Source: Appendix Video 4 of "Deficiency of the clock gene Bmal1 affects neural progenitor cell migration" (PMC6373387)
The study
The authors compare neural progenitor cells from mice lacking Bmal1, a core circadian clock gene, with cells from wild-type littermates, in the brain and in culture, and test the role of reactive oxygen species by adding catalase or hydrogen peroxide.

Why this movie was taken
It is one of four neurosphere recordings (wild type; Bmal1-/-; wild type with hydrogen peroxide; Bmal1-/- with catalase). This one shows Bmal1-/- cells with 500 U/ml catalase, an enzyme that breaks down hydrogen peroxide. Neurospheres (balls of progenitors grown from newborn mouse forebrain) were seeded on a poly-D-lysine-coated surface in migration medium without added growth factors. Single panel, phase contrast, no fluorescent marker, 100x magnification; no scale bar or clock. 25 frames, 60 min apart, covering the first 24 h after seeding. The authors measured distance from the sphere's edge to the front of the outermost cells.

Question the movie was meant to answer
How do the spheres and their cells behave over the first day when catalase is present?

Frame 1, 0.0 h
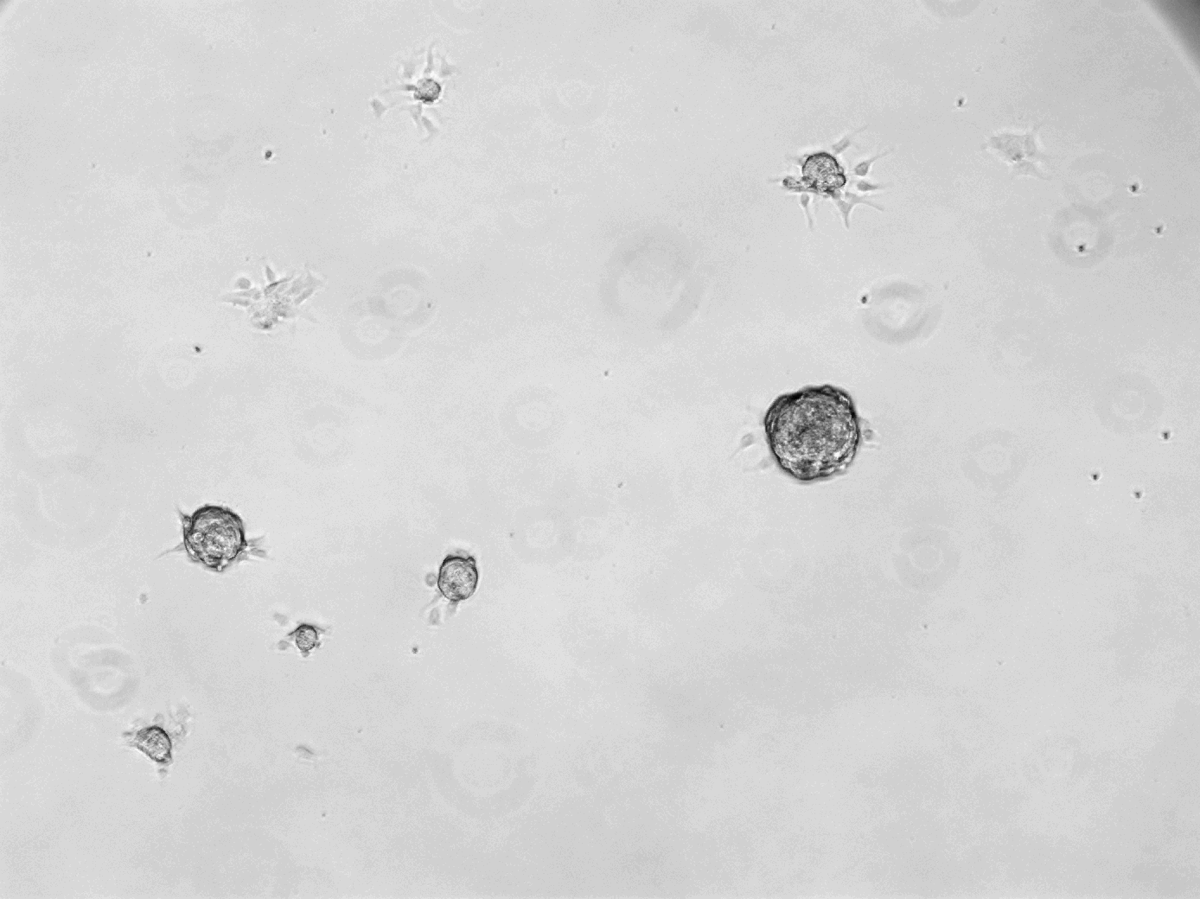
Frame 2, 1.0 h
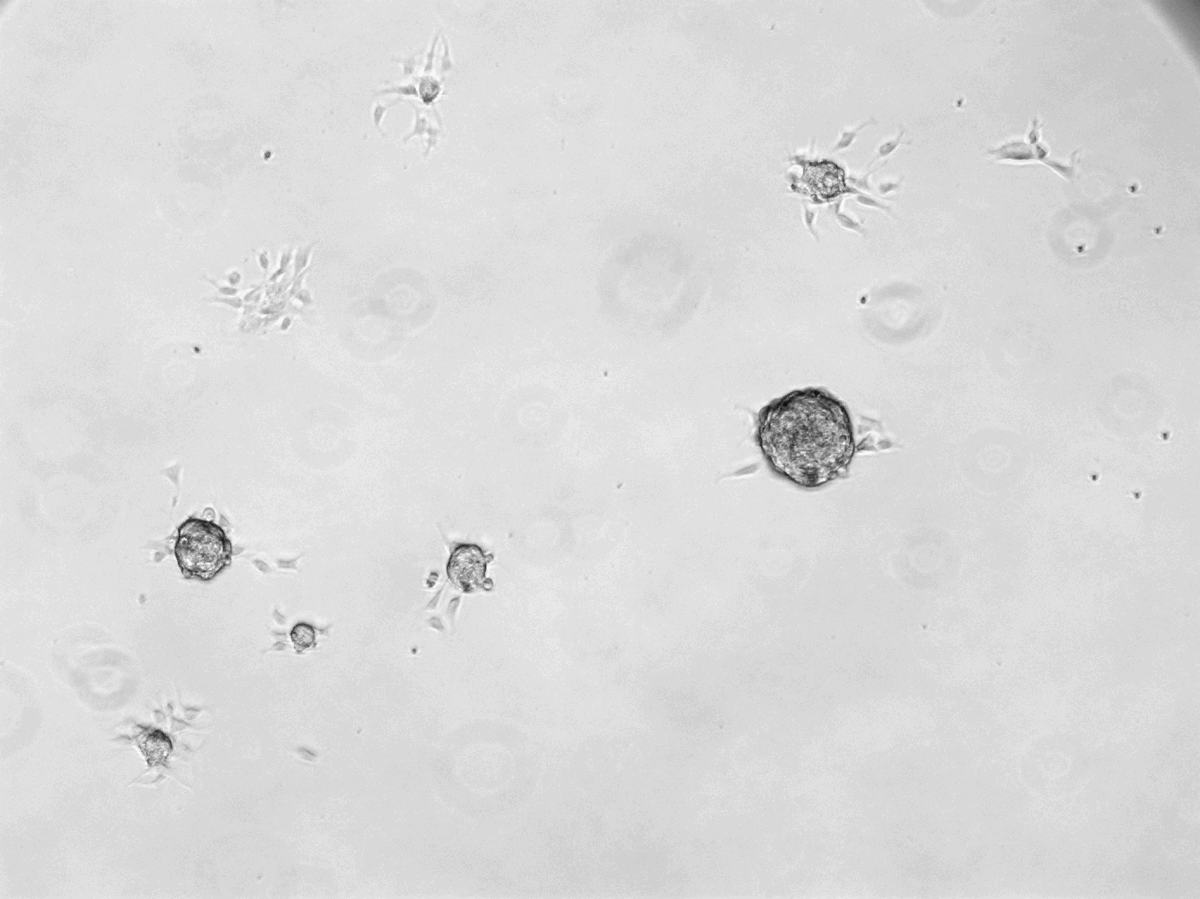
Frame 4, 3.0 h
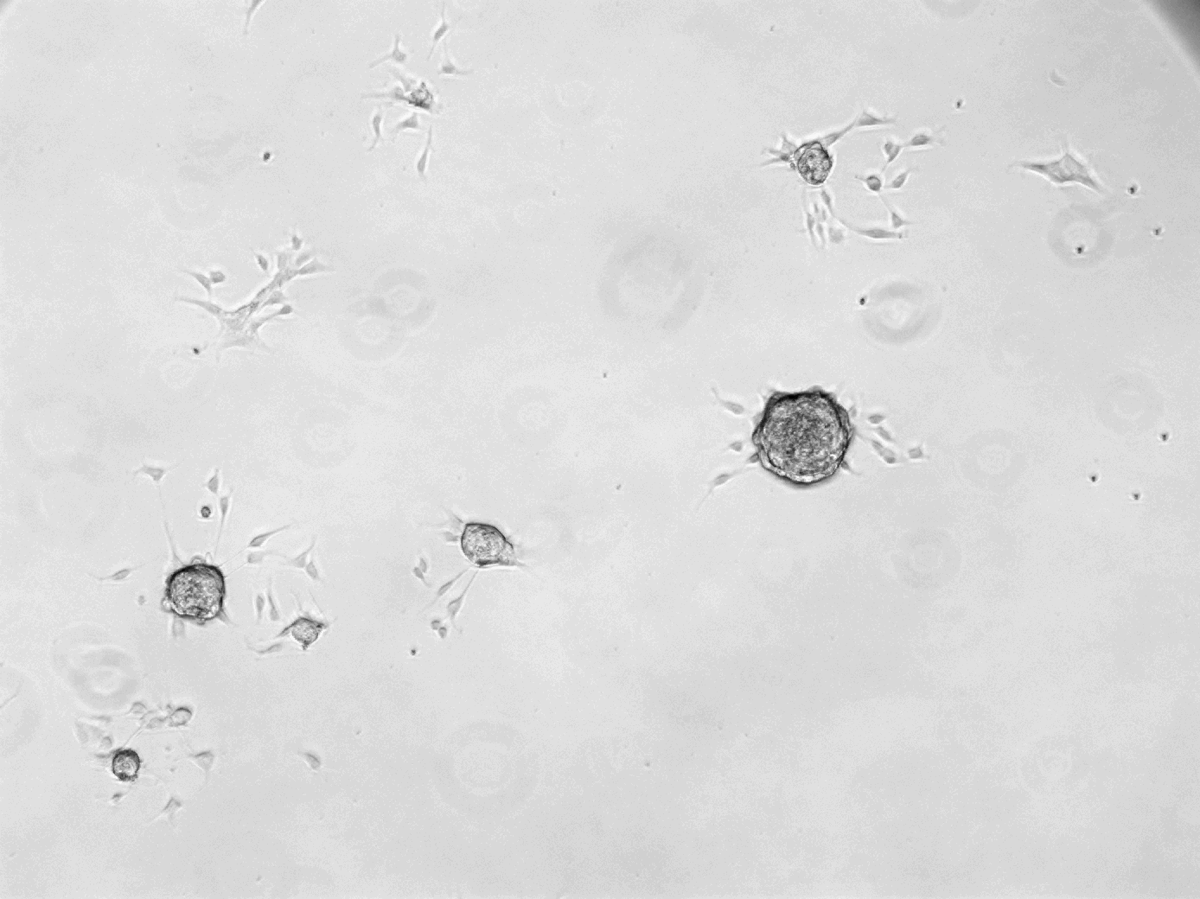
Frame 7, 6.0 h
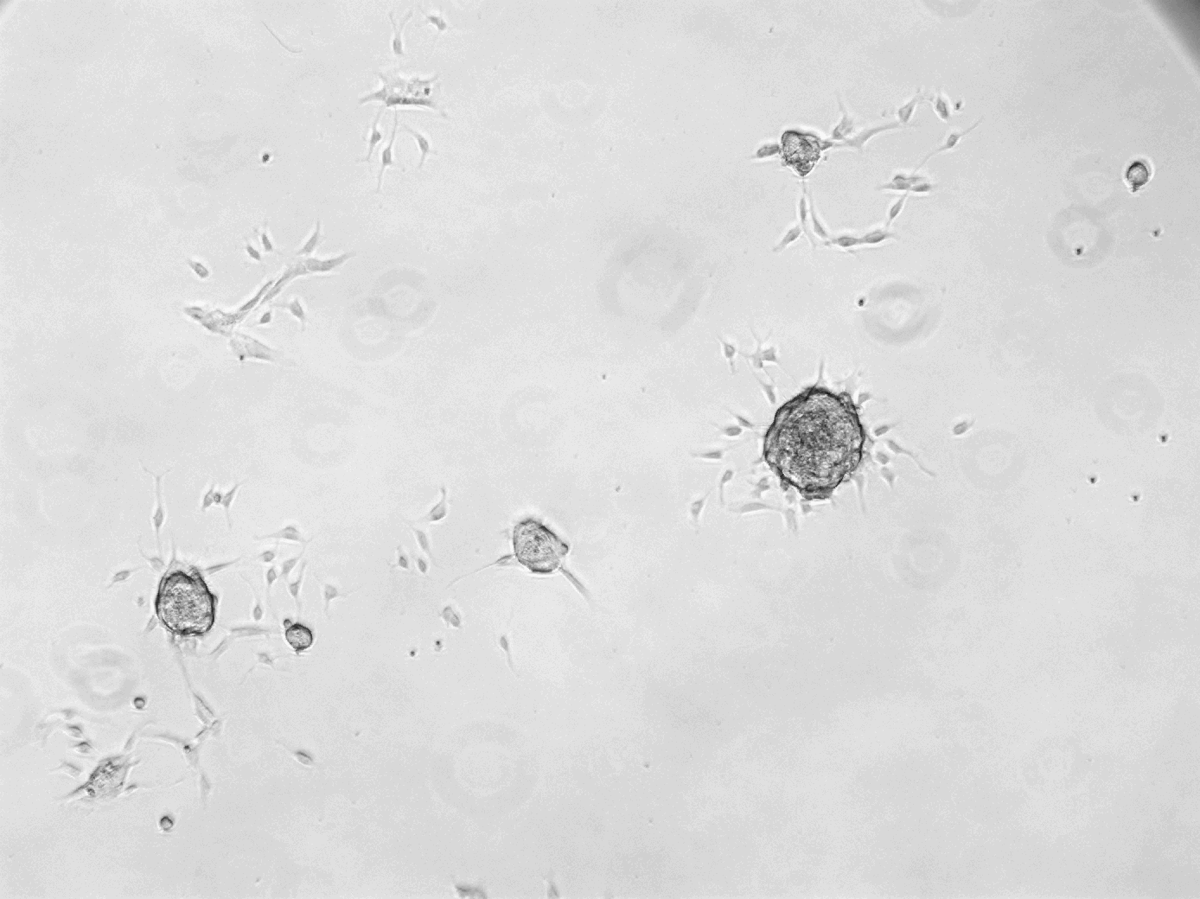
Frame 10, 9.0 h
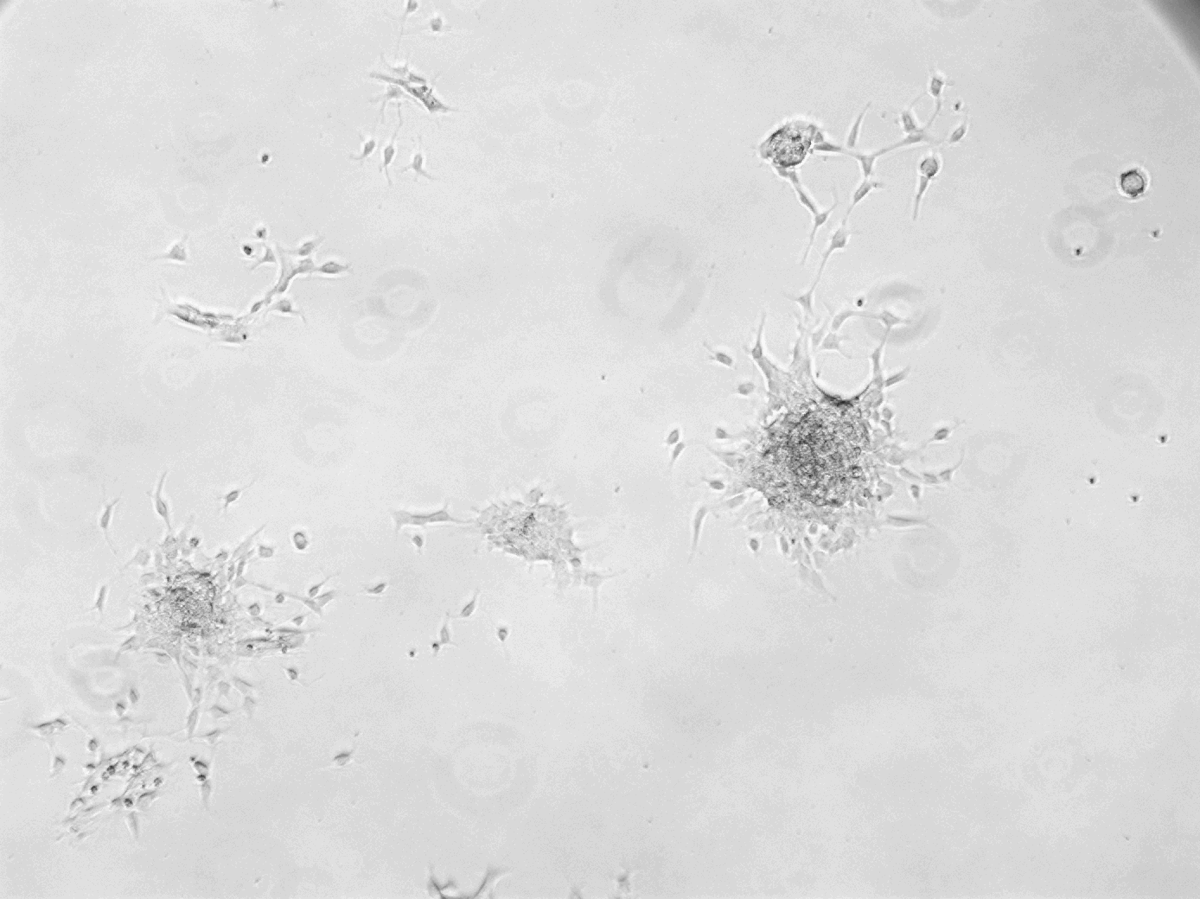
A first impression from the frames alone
Four spheres each slide away from the side where most of their single cells end up. Seen: the left sphere moves down from emigrants above and beside it (0-6 h). The middle sphere moves up and right from cells at lower left (0-6 h). The upper-right sphere moves about one diameter up and left from cells at lower right (about 2-9 h). The lower-left sphere moves down and left from cells above and to its right (0-6 h). Debris stays fixed, and the largest sphere and the smallest sphere beside the left one barely move. The notes describe sliding in two spheres; the shared geometry across four is unexplained. Inference: a chance asymmetry in grip may polarise a whole sphere, which then crawls and drops cells behind it, so some 'emigrants' may be a trail. Alternatively, the sphere and its released cells may repel each other. Either way, edge-to-front distance would grow without cells crawling outward.

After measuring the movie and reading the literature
Some neurospheres crawl, leaving early cells behind
In the first hours after plating, four of six small balls of brain progenitor cells in this recording moved bodily while the released cells that could be followed mostly moved less, so the cells ended up behind them, and once that trail effect is allowed for there is no sign that the balls steer away from their cells.

What cannot be tested comes first. One phase-contrast frame an hour, without labels or force measurement, cannot show what drives a sphere or where each cell came from.

The sliding is real. Debris shifts by about a pixel, while four of six spheres in this movie move by more than their radius in 6 h: 86, 75, 57 and 33 px. The first is about 100 um by the bar of Fig. 6a. The largest and smallest spheres barely move.

At the end, the single cells lie opposite to the movement in four of four spheres (cosines -0.90 to -1.00). This is nearly forced: any sphere leaving a slow cell cloud has the cloud behind it. Random directions give -0.84 on average against -0.95 observed, p = 0.28, and from the starting position only two of four clouds lie on the opposite side.

The trail reading is supported for the cells I could follow: 12 of 13 free cells moved less than their sphere. Five of the 13 moved forward rather than back, which speaks against repulsion, and a tethered cell travelled with its sphere.

Steering was tested in three ways. Step by step, spheres seemed to move away from cells, but when each whole trajectory is rotated through the same cells the null is identical (17 spheres, -0.16 against -0.16, p = 0.48). The earlier p = 0.006 is withdrawn. The first cells' direction does not predict motion across all spheres (5 of 11 at frame 1; 7 of 15 at frames 1-2). In its favour, hand-read frame 1 cells lie opposite in three of four sliding spheres here, and 4 of 6 and 5 of 7 moving spheres by automatic detection. Wild type goes the other way in three of three spheres. Steering is therefore unlikely, not disproved.

Sliding of at least 40 px occurs in 1 of 3 wild-type spheres, 0 of 5 Bmal1-/- and 3 of 4 with hydrogen peroxide. With one movie each, this says nothing about genotype or treatment. The wild-type sphere wanders out and returns over a cell it left.

The readout point is narrow. Using the moved rather than the original edge changes the furthest-cell distance from 63 to 118 px, 90 to 107 and 124 to 145, but from 89 to 79 in the fourth sphere; mean distance rises in four of four. The paper measures perimeter to front, in spheres of 100-150 um; by the inferred scale only the largest here is that size, and it hardly moved. Any effect on the curves of Fig. 6 is untested.

Motile neurospheres are known in enteric cultures; this is a modest new case.

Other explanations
1) Early attachment polarises a sphere away from its first cells, about 0.08. For: hand-read frame 1 cosines -0.84, -0.97, -0.95 (left +0.33), 3 of 4; among moving spheres only, 4 of 6 (frame 1) and 5 of 7 (frames 1-2) negative. Against: all-sphere tests null, as above; a check, which measured from frame 1, gave 5 of 15 negative; trail-controlled steps null; WT opposite (0 of 3 spheres negative, +0.54). 2) Repulsion between sphere and cells, about 0.04. For: one left-sphere cell moved 24 px backward against 33 px for the sphere. Against: 5 of the 13 followed cells moved forward with the sphere's direction, and the tethered cell followed it. 3) Pull by tethers or neighbouring spheres, about 0.10. For: three H2O2 spheres converge; tethers in a check. Against: the middle sphere in the main movie moves without touching a neighbour. Force untested. 4) Drift or flow, about 0.03: drift is excluded; a shared flow is disfavoured because spheres move in different directions at the same time.

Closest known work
Nearest opened: PMC10557225, where enteric neurospheres 'were motile, capable of merging together' and ganglion-like spheres migrate along neurite bundles and fuse. Same: whole-sphere motility. Differs: enteric, not forebrain. Left as new: only measured displacement of forebrain spheres during a migration assay, and its size relative to the perimeter-to-front readout. PMC8915868 (opened): distance from sphere core to furthest cells, at four opposite positions; sphere movement not treated in the passages read. Not opened, abstracts only: PMC3367915 (progenitor aggregation), PMC8786814 (theory of motion of cohesive cell layers), PMC4509518 (contact inhibition of locomotion). Eight searches found nothing on sphere position against emigrants; the search covers open titles and abstracts only.

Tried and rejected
The first disc tracker was off-centre and dropped. Automatic cell detection misassigns some cells between neighbours: start-position cosine for the middle sphere +0.47 automatic, -0.95 by hand. The hand lists carry reading error; removing six cells near the left sphere's small neighbour moves its start cosine from +0.51 to +0.91 and its final cosine from -0.90 to -0.99. The pooled step test (p = 0.006) is withdrawn: it ignored the trail, and with the trail controlled p = 0.48. My first report said sliding occurs in all four conditions; in Bmal1-/- it is weak (1 of 5, 0 of 5 at 40 px), so that is narrowed. Size does not predict excursion (18 spheres, Spearman -0.10, p = 0.69). Genotype or treatment effects on sliding cannot be judged from one movie each.

